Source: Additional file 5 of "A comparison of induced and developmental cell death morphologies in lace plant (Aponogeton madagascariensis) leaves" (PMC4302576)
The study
Lace plant leaves form holes by developmental programmed cell death. The authors apply heat, salt, acid or base at different strengths to leaf cells that would not normally die in this process, film them live, and compare their morphology with that of developmental cell death.

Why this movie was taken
It is the lowest of three salt concentrations tested (100 mM, 400 mM and 2 M NaCl). A piece of a window-stage leaf, about 5 mm², was mounted in 100 mM NaCl under a sealed cover slip. The view shows epidermal cells of the type called NPCD (cells outside the developmental death programme), in colour by DIC light microscopy, single panel, with no fluorescent marker. Pink comes from anthocyanin in vacuoles of the underlying mesophyll; green comes from chlorophyll in chloroplasts. Observation was planned for up to 6 h; the 1 min movie plays at about 360× real speed. No clock or scale bar is visible in the supplied frames.

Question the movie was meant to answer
How, if at all, do the vacuole, chloroplasts, nucleus, cytoplasm and plasma membrane change over time in this salt solution, and do the cells survive?

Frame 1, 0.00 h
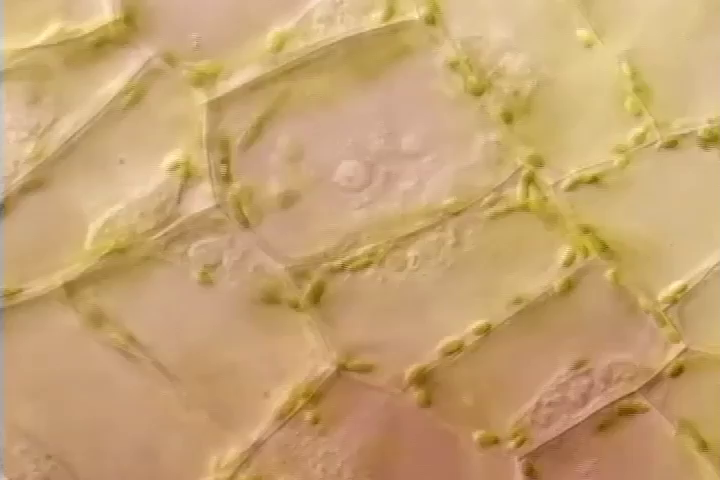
This is a living sheet of leaf epidermis, in which each cell is normally a large, water-filled vacuole with a thin layer of cytoplasm around it. The vacuole's solutes draw in water, and the resulting turgor presses the cytoplasm and plasma membrane against the wall. Cytoplasmic streaming, driven by myosin on actin in plant cells generally, carries organelles through that layer.

The salt tests this in two ways. It lowers the water potential outside, pulling water from the vacuole, and it supplies Na⁺ and Cl⁻, which are toxic unless pumped out or stored in the vacuole. At 100 mM the solution is about 0.2 osmolar, probably weaker than the cell sap, so turgor should fall without plasmolysis.

The cells look intact at the start. Chloroplasts are discrete and green and mostly line the walls, as expected when a full vacuole confines the cytoplasm, and I see no clear plasmolytic gap. Granular, vesicle-rich cytoplasm collects in patches, some lens-shaped against a wall; these may hold nuclei, and the rounded body in the central cell could be a nucleus or a vesicle. Patchy anthocyanin pink suggests that the mesophyll vacuoles below still hold their pigment. One frame cannot show streaming, so viability remains to be tested.

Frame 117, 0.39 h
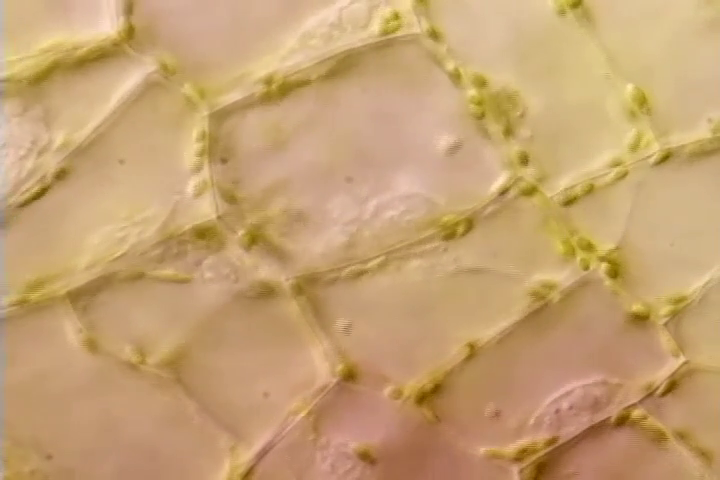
The cells are alive and still streaming, which the first frame could not show. Chloroplasts keep changing places along the walls: a row of them now lines the wall to the left of the central cell, where few sat before, while others have left or regrouped. They travel along the cell edges and stay discrete and green, which fits directed, probably actin-myosin transport better than passive drift.

Cytoplasm is also being redistributed. In the central cell, the rounded body and its surrounding granular cytoplasm shift over about 0.13 to 0.32 h toward the lower wall, where a granular mound now lies. Such joint movement suits a nucleus, though a vesicle or focus change is not excluded. From about 0.1 h a separate granular clump drifts near the same cell's lower left corner, and a similar one nears the opposite wall by 0.39 h. These are probably aggregates in the vacuole, and untreated cells of this type filmed in water form them too, so they need not report salt damage.

No membrane has visibly pulled off a wall, and the pink persists, so vacuoles apparently remain sealed and large. Turgor may have dropped, but 100 mM NaCl has not caused plasmolysis so far.

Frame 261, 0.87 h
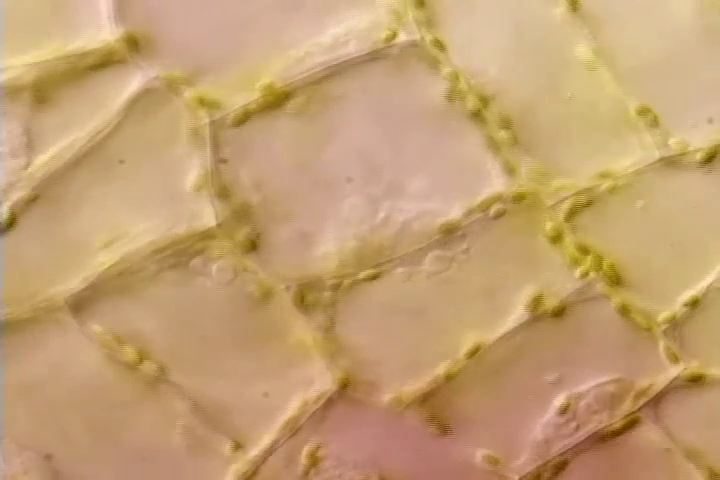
The cells are still streaming after nearly an hour in salt, as vigorously as at the start, so they are still spending ATP and keeping a working cytoskeleton. The chloroplast row on the wall left of the central cell has mostly dispersed by 0.71 h, with only a few back there now, while chloroplasts keep regrouping along other walls. They remain discrete and green.

The cytoplasm holds clear, round vesicles that persist beside the junction at the central cell's lower left. Similar vesicles reappear just below its lower wall from 0.47 h, so the thinning I noted there was transient traffic rather than loss. They may be small vacuoles or endosomes; whether salt induces them is unclear, since vesicles were present at the start. The central mound stays by its wall but loses its smooth, domed outline, perhaps through rearrangement or focus.

Granular clumps keep passing through the plane of the central cell, clearly at 0.48 to 0.66 h and 0.74 to 0.82 h, and small ones appear in the cell below from 0.42 h. Their repeated coming and going fits aggregates circulating in the vacuole, stirred by the moving cytoplasm around it.

No membrane visibly leaves its wall and the pink persists, so survival without plasmolysis still fits.

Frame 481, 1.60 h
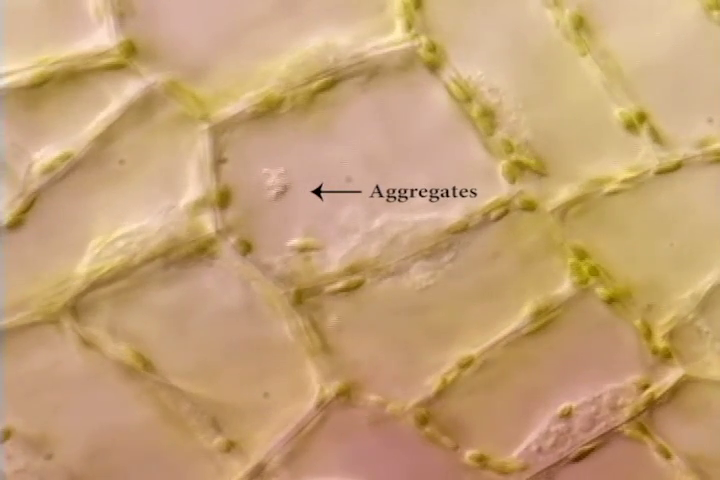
The cells stream vigorously until about 1.45 h, then slow together. Chloroplasts loop across the central cell's face at about 1.02 to 1.22 h and regroup along walls, but between 1.45 and 1.60 h the change from one moment to the next falls about threefold on every wall in view. Such a joint fall would follow if salt reached all the cells and weakened their energy supply or actin; a change in playback rate could look the same.

The authors now label aggregates. The granular clump in the central cell, clear from about 1.30 h and still there at 1.60 h, is like the clumps seen there since the first minutes, and a second arrow, shown from about 1.38 h, marks a smaller one in the cell below. They may be vesicles or organelle debris loose in the vacuole, jostled by Brownian motion, or carried in cytoplasm across the cell face. Vacuolar aggregates occur in dying lace plant cells [PMC6817616], but untreated cells of this type filmed in water form them too, so they do not show death or even a specific salt effect.

Finer granules gather beside chloroplasts on the central cell's upper right wall, and the lower right lens lengthens, crowded with vesicles. Pink persists, with no clear plasmolysis.

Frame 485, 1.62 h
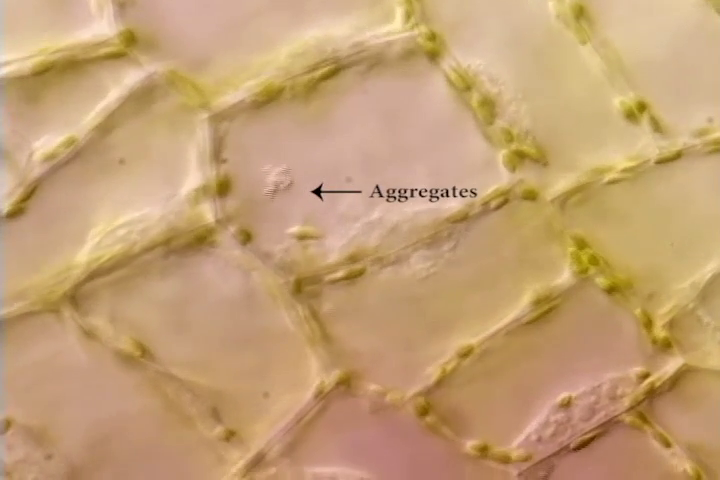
The cells hold their state over this interval of about a minute, which is too short to test survival. The whole sheet jumps in one step, by roughly half a chloroplast length, so this is a join in the recording or a stage move rather than tissue movement, and I judge movement relative to the walls. The organelles differ more across the join than between neighbouring moments on either side, so a few minutes may be missing.

Relative to the walls, the aggregate in the central cell is the main thing that moves. It changes outline and is displaced from the neighbouring chloroplast below it, so it is a loose cluster not fixed to the wall. Brownian jostling in vacuolar sap or slow carriage in a thin cytoplasmic layer would both do this, and one small displacement cannot separate them.

Most chloroplasts keep their places along the walls and stay discrete and green, and the vesicle-filled lens in the lower right cell is unchanged. This brief interval cannot show whether the slowing continues. Pink persists and no membrane visibly leaves its wall, so the aggregates still come without signs of vacuole collapse or plasmolysis.

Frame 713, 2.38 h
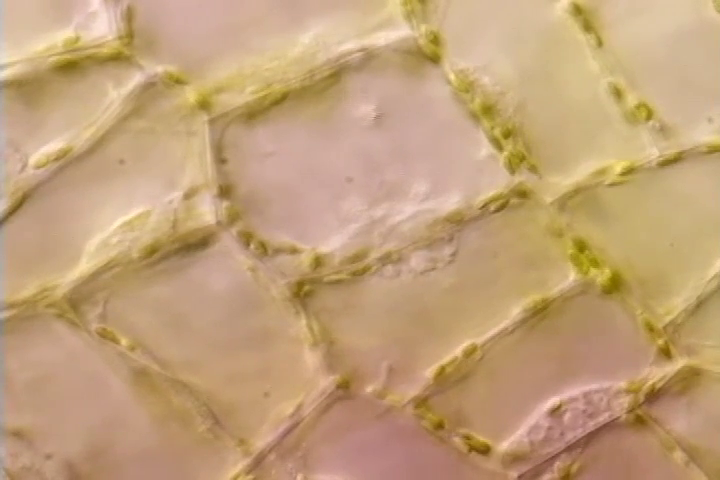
The cells' streaming fades almost to rest. At 1.62 h wall chloroplasts still rearrange within minutes, but the pattern along the walls changes less and less, and by about 2.3 to 2.4 h six minutes leave it nearly identical. Untreated cells of this type filmed in water under the same kind of sealed mount keep streaming for six hours, so mounting alone is an unlikely cause if playback is constant. Salt may have cut ATP supply or disturbed actin; neither is measured here.

The central cell's aggregate still moves. It climbs toward the upper wall by 1.87 h, then passes along that side beyond mid-cell by 2.38 h, becoming smaller. It is probably loose in the vacuole and carried by residual flow, since random jostling alone would not be expected to give so directed a path; a thin cytoplasmic layer could also carry it.

In the same cell's lower left corner, chloroplasts that stood over the vacuole settle from 2.00 h into a curved chain cutting across the corner. This may be cytoplasm pooling there, or the first slight retraction of the membrane from the wall; I cannot see the membrane well enough to decide.

The lenses in the left and lower right cells bulge with cleaner edges. Chloroplasts stay green and pink persists, so I see no vacuole collapse or clear plasmolysis.

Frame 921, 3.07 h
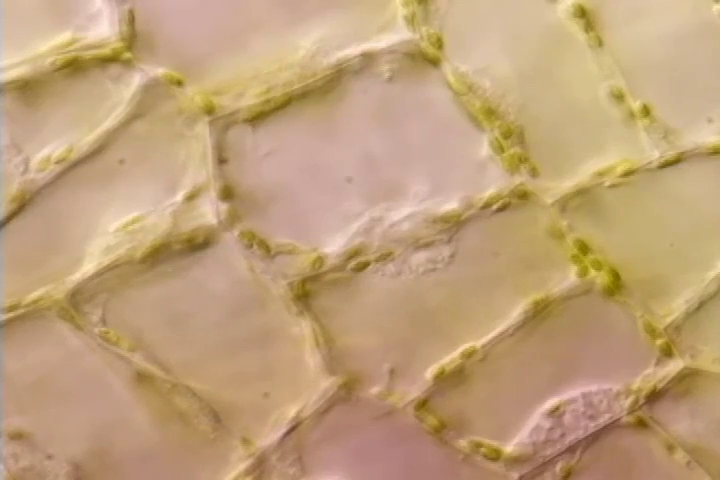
The cells remain nearly at rest. Over about 40 minutes most chloroplasts keep their places along the walls, with only small local shifts, whereas in the first hour and a half they regrouped along whole walls. This continues the decline seen by 2.38 h and suggests streaming close to arrest, perhaps from falling energy supply or salt-altered ion balance acting on actin. In lace plant cells, streaming also stops late in developmental death [PMC3118178], so arrest is a warning sign, though not death while vacuoles stay whole.

Motion has not stopped completely: the central cell's aggregate drifts gradually to the upper wall, where a small remnant lies by 3.07 h. It may be joining the peripheral cytoplasm, breaking up or leaving focus.

The chloroplast chain across that cell's lower left corner holds, and a curved edge also rounds its upper left corner. In the cell to the left, cytoplasm spans the lower right corner beside the lens, and an edge along the upper left wall bows more clearly. Several rounded corners make slight membrane retraction more plausible, but pooled cytoplasm would look similar. The lower right lens also has a sharper, domed boundary. Green chloroplasts and lasting pink give no sign of vacuole collapse or death.

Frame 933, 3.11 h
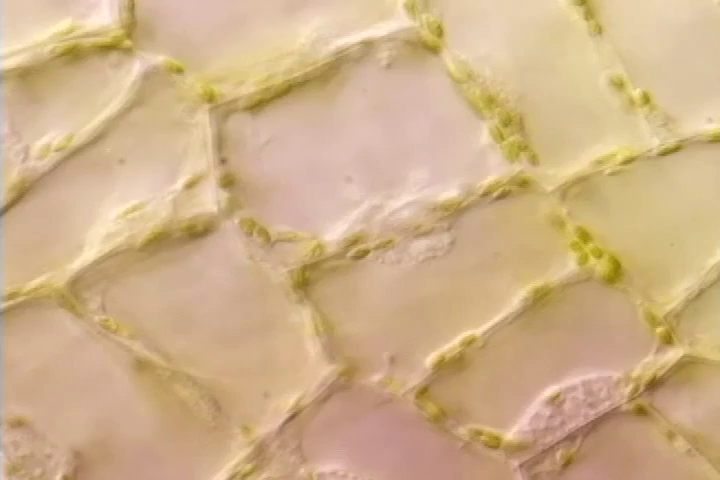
The cells hold steady over these two to three minutes, too short an interval to tell whether streaming has slowed further. Chloroplasts keep their places along the walls, the small remnant of the aggregate stays by the central cell's upper wall, and the lower right lens keeps its domed, vesicle-filled shape. The pink looks paler only because the whole image brightens, so it does not suggest that mesophyll vacuoles are losing anthocyanin.

The cell to the left refines my earlier reading. At its lower right corner, a chloroplast-bearing edge encloses a fairly clear space crossed by a fine strand, rather than a uniform pool of cytoplasm. It could be a cytoplasmic strand cutting off a pocket of vacuole, or a membrane slightly withdrawn from the wall but still tethered. The edge does not advance here, so no active shrinkage is visible. Intact green chloroplasts still fit survival, with mild plasmolysis possible but unproven.

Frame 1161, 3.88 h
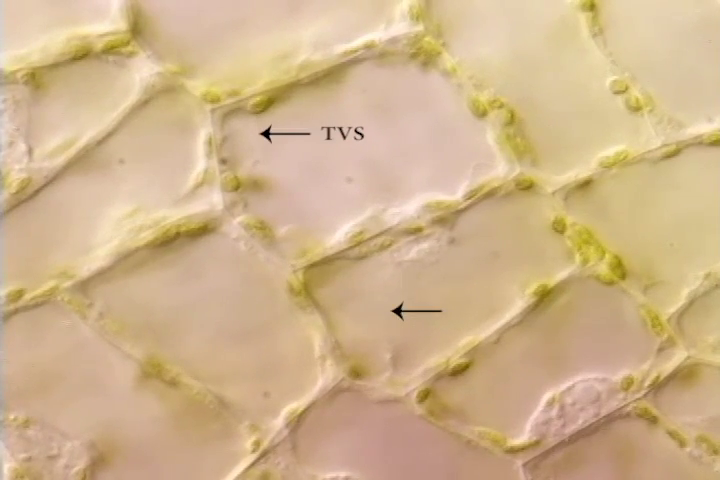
The cells stay nearly still, and most of the new look comes from a slight sideways shift and a change of focal plane at about 3.20 to 3.40 h. Chloroplasts along several walls turn crisp or blurred at that time, but most stay where they were, so this is not renewed streaming; afterwards the pattern again changes very little.

The authors now label transvacuolar strands (TVS): thin cytoplasmic threads, sheathed in tonoplast, that cross the vacuole and, in lace plant, appear to carry mitochondria and chloroplasts [PMC3118178]. A faint thread lies near the central cell's left wall, where it was already discernible at 3.11 h; the one marked in the cell below shows only as a very faint line near 3.70 h.

In the cell to the left, the edge bridging the lower right corner steepens from about 3.3 h, loses its link to the granular mound by about 3.6 h and shortens toward the side wall by 3.88 h. Focus starts this change, but the continuing shortening suggests cytoplasm slowly drawing back into the corner, which weakens the case for membrane retraction. The central cell's corner chain keeps its chloroplast pair; only its far end blurs.

The lower right lens looks shorter and rounder, partly through the same focus change. Green chloroplasts and lasting pink still fit survival without clear plasmolysis.

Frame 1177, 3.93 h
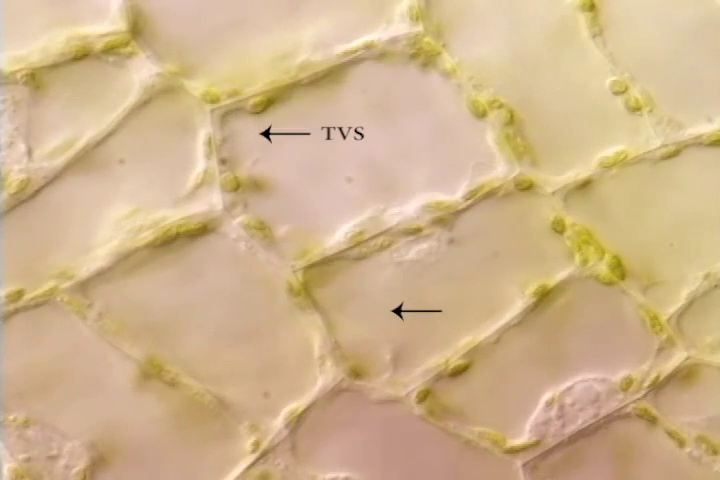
The cells show no measurable movement over these roughly three minutes. Chloroplasts keep their places along the walls, the granular mound in the cell to the left and the domed, vesicle-filled lens at the lower right keep their outlines, and the faint transvacuolar strand near the central cell's left wall neither moves nor breaks.

This stillness seems to belong to the cells. The picture keeps the same fine fluctuation as before, as a live recording does, so it is not simply frozen under the label. It continues the near-rest seen since about 2.4 h, and means that large organelles are hardly being transported, although three minutes alone could not show slow streaming. The marked strands may still hold their shape by actin without carrying visible traffic.

With green, discrete chloroplasts, lasting pink and no clear membrane retraction, survival without clear plasmolysis still fits, but it now rests on intact structure more than on transport.

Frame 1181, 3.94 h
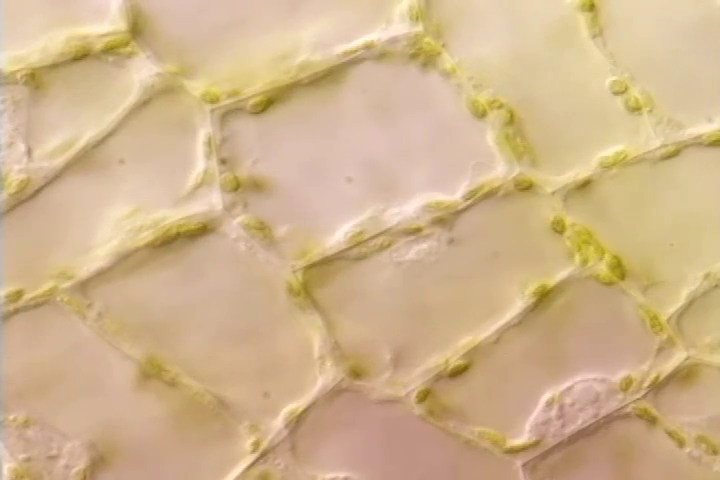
The cells show no change over this half-minute or so; only the authors' labels disappear. Chloroplasts, the granular cytoplasm along the central cell's lower wall and the vesicle-filled dome at the lower right keep their places, as expected of cells whose streaming has been close to rest since about 2.4 h. So short an interval adds nothing about whether any slow transport remains.

With the labels gone, I still cannot resolve a distinct transvacuolar strand where the arrow pointed in the cell below the central one, and the thread near the central cell's left wall remains faint. Such strands are thin and easily fall outside the shallow DIC focal plane, so I take both identifications from the authors. Green, discrete chloroplasts, lasting pink and the lack of clear membrane retraction leave survival without clear plasmolysis as the best reading, neither strengthened nor weakened here.

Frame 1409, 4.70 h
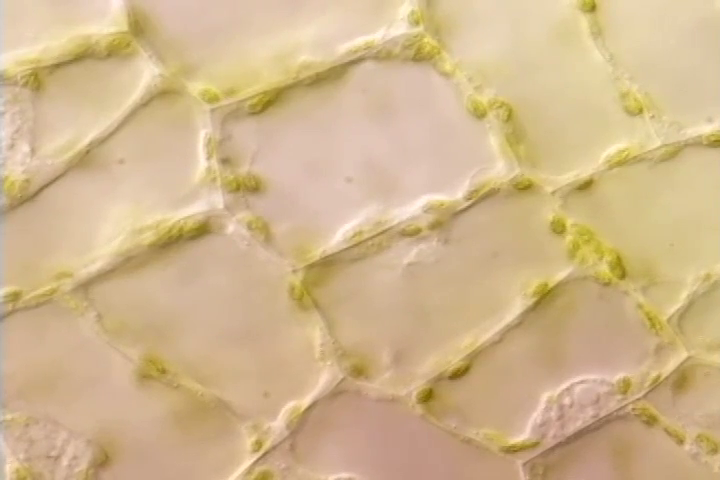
The cells stay in slow, local remodelling. Most chloroplasts keep their wall positions for about 45 minutes, unlike the wall-length regrouping of the first hour and a half, so large-scale streaming is still nearly arrested. In the cell at the upper right, one of two neighbouring chloroplasts dims and fades from about 4.2 h and is no longer distinct by 4.70 h; it probably sinks out of focus or slips behind its neighbour, so it is weak evidence of transport. The pair now at the central cell's left wall is partly a focus effect, as the second was already there, blurred.

In the cell to the left, the remaining stub of the broken bridge draws back against the side wall, mostly by 4.20 h. Cytoplasm returning to the wall favours a retracted strand over plasmolysis. The vesicle patch below the central cell's lower wall shrinks to thin wisps, by dispersal or loss of focus, while the transvacuolar strand near that cell's left wall becomes clearer.

The lower right lens stays domed. Green chloroplasts and lasting pink still fit survival.

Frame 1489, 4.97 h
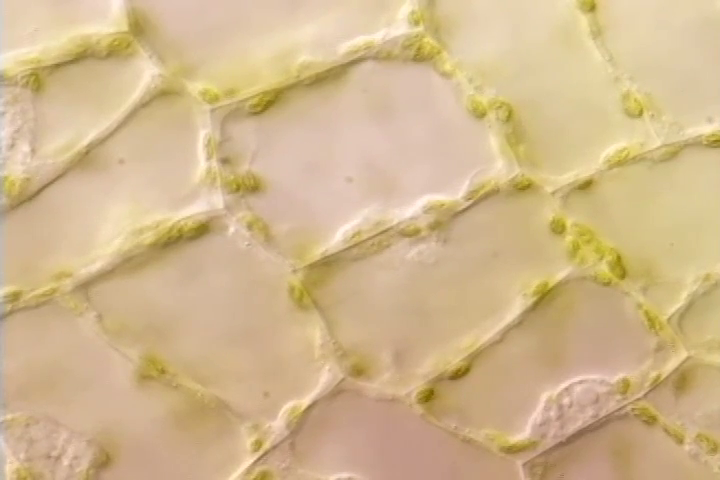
The cells have become quiet at the scale of chloroplasts, but their finer cytoplasm still moves. Over about 16 minutes almost every chloroplast keeps its place along the walls. Meanwhile, the wispy patch below the central cell's lower wall changes outline repeatedly and ends as a compact, granular clump, and small granules rearrange at the junction to the lower left of that cell. The patch I described as shrinking to wisps was therefore not simply being lost.

This contrast suggests weak streaming that shifts small vesicles while chloroplasts stay anchored, probably by actin. Brownian motion could account for the granule jitter, so it is weaker evidence of life than the earlier chloroplast travel.

The transvacuolar strand near the central cell's left wall persists, and the lower right lens keeps its dome, so the vacuoles still seem intact. Chloroplasts stay green, pink persists, and no membrane visibly draws away from a wall: survival without clear plasmolysis still fits after nearly five hours.

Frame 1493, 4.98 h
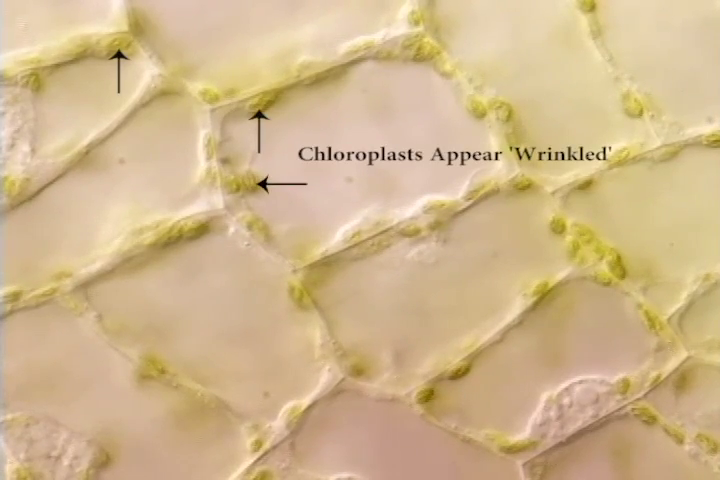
The cells do not visibly change over this half-minute; what is new is the authors' label, which marks three chloroplasts as "wrinkled". The one at the central cell's left wall shows it best, with a ridged, uneven surface that was already there at 4.97 h, so the wrinkling developed earlier. My notes, which tracked only colour and position, missed this texture.

Wrinkling probably means that the chloroplasts have lost water or changed internally. If salt concentrates the cytosol, the stroma shrinks osmotically and the envelope can pucker; in other salt-stressed plants, chloroplast structure also becomes disordered [PMC10054032]. Starch grains or overlapping chloroplasts could look similar in DIC.

The marked chloroplasts stay green and whole, so this suggests stress within living cells rather than chlorophyll loss or death. The vacuoles still seem intact, without clear plasmolysis. Chloroplasts that are both ridged and no longer travelling fit one stress state, but the movie does not show that one causes the other.

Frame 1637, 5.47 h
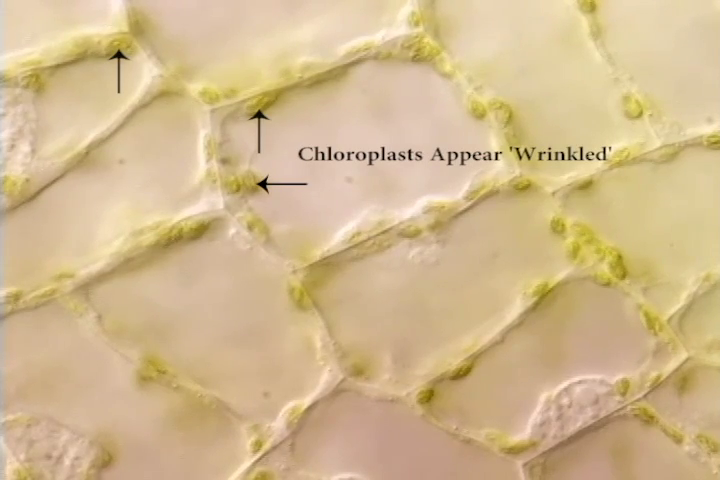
The cells remain nearly stationary at the scale of chloroplasts, with only local cytoplasmic motion, so the near-rest reached by about 2.4 h now extends to about five and a half hours. Almost every chloroplast keeps its wall position for half an hour. The granular clump under the central cell's lower wall still shifts slightly, more than the empty vacuole beside it. Fine granular cytoplasm also looks more distinct at the lower end of the upper right cell, by accumulation or focus.

Chloroplast streaming is therefore close to arrest, perhaps because salt has cut energy supply or disturbed actin. Brownian jitter could account for the remaining fine movement, and anchoring could hold chloroplasts even if some transport persists. Survival now rests more on structure than on transport.

The marked chloroplasts stay wrinkled but green and whole, without visible worsening. The lower right lens keeps its dome, pink persists, and no membrane clearly leaves a wall, consistent with sublethal stress rather than vacuole collapse.

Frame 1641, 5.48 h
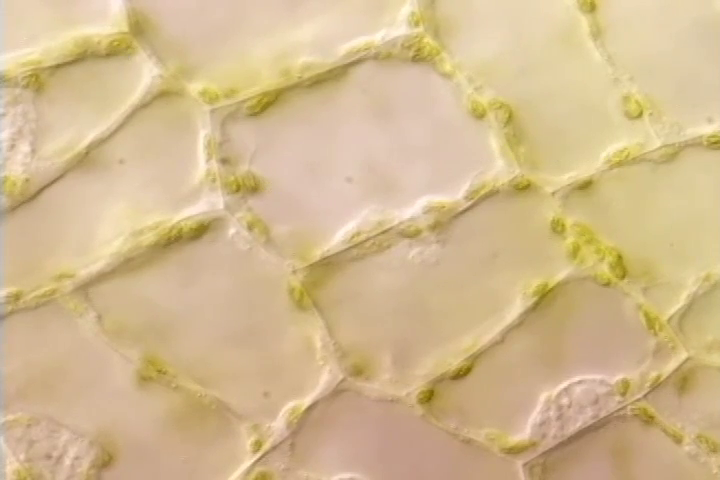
The cells do not visibly change over this half-minute or so; only the authors' labels disappear. Chloroplasts and the granular clump below the central cell's lower wall stay in place, which continues the near-arrest of streaming but is too short to add to it.

Without the labels, the chloroplast at the central cell's left wall is clearly ridged, yet green and whole. Mild water loss from the stroma or internal disordering remains a probable cause, but starch or overlapping chloroplasts could look similar. A faint strand still curves through the vacuole beside it, which suggests an intact tonoplast. With the vesicle-filled dome, lasting pink and no clear membrane retraction, sublethal stress without clear plasmolysis remains the best reading, with no new support here.

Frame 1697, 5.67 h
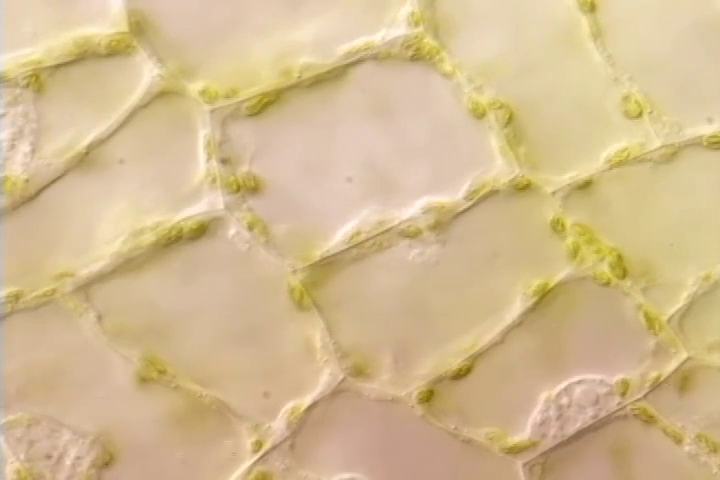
The cells show almost no movement over these roughly 11 minutes. Chloroplasts stay in place along the walls, the vesicle-filled dome at the lower right keeps its outline, and the granular clump below the central cell's lower wall changes only slightly. That clump rearranged visibly before 4.97 h, so even fine cytoplasmic movement has probably weakened. What remains is small enough for Brownian jitter, so active transport is not demonstrated here.

The small dark specks over several vacuoles keep fixed places even when the tissue shifts, so they lie outside the cells and are not aggregates.

The faint strand near the central cell's left wall persists beside the ridged, green chloroplast, the pink remains, and no membrane clearly leaves a wall. Structure therefore still suits stressed but surviving cells without clear plasmolysis. In lace plant developmental death, streaming also stops before the cells collapse [PMC3118178], so near-arrest leaves their later fate open.

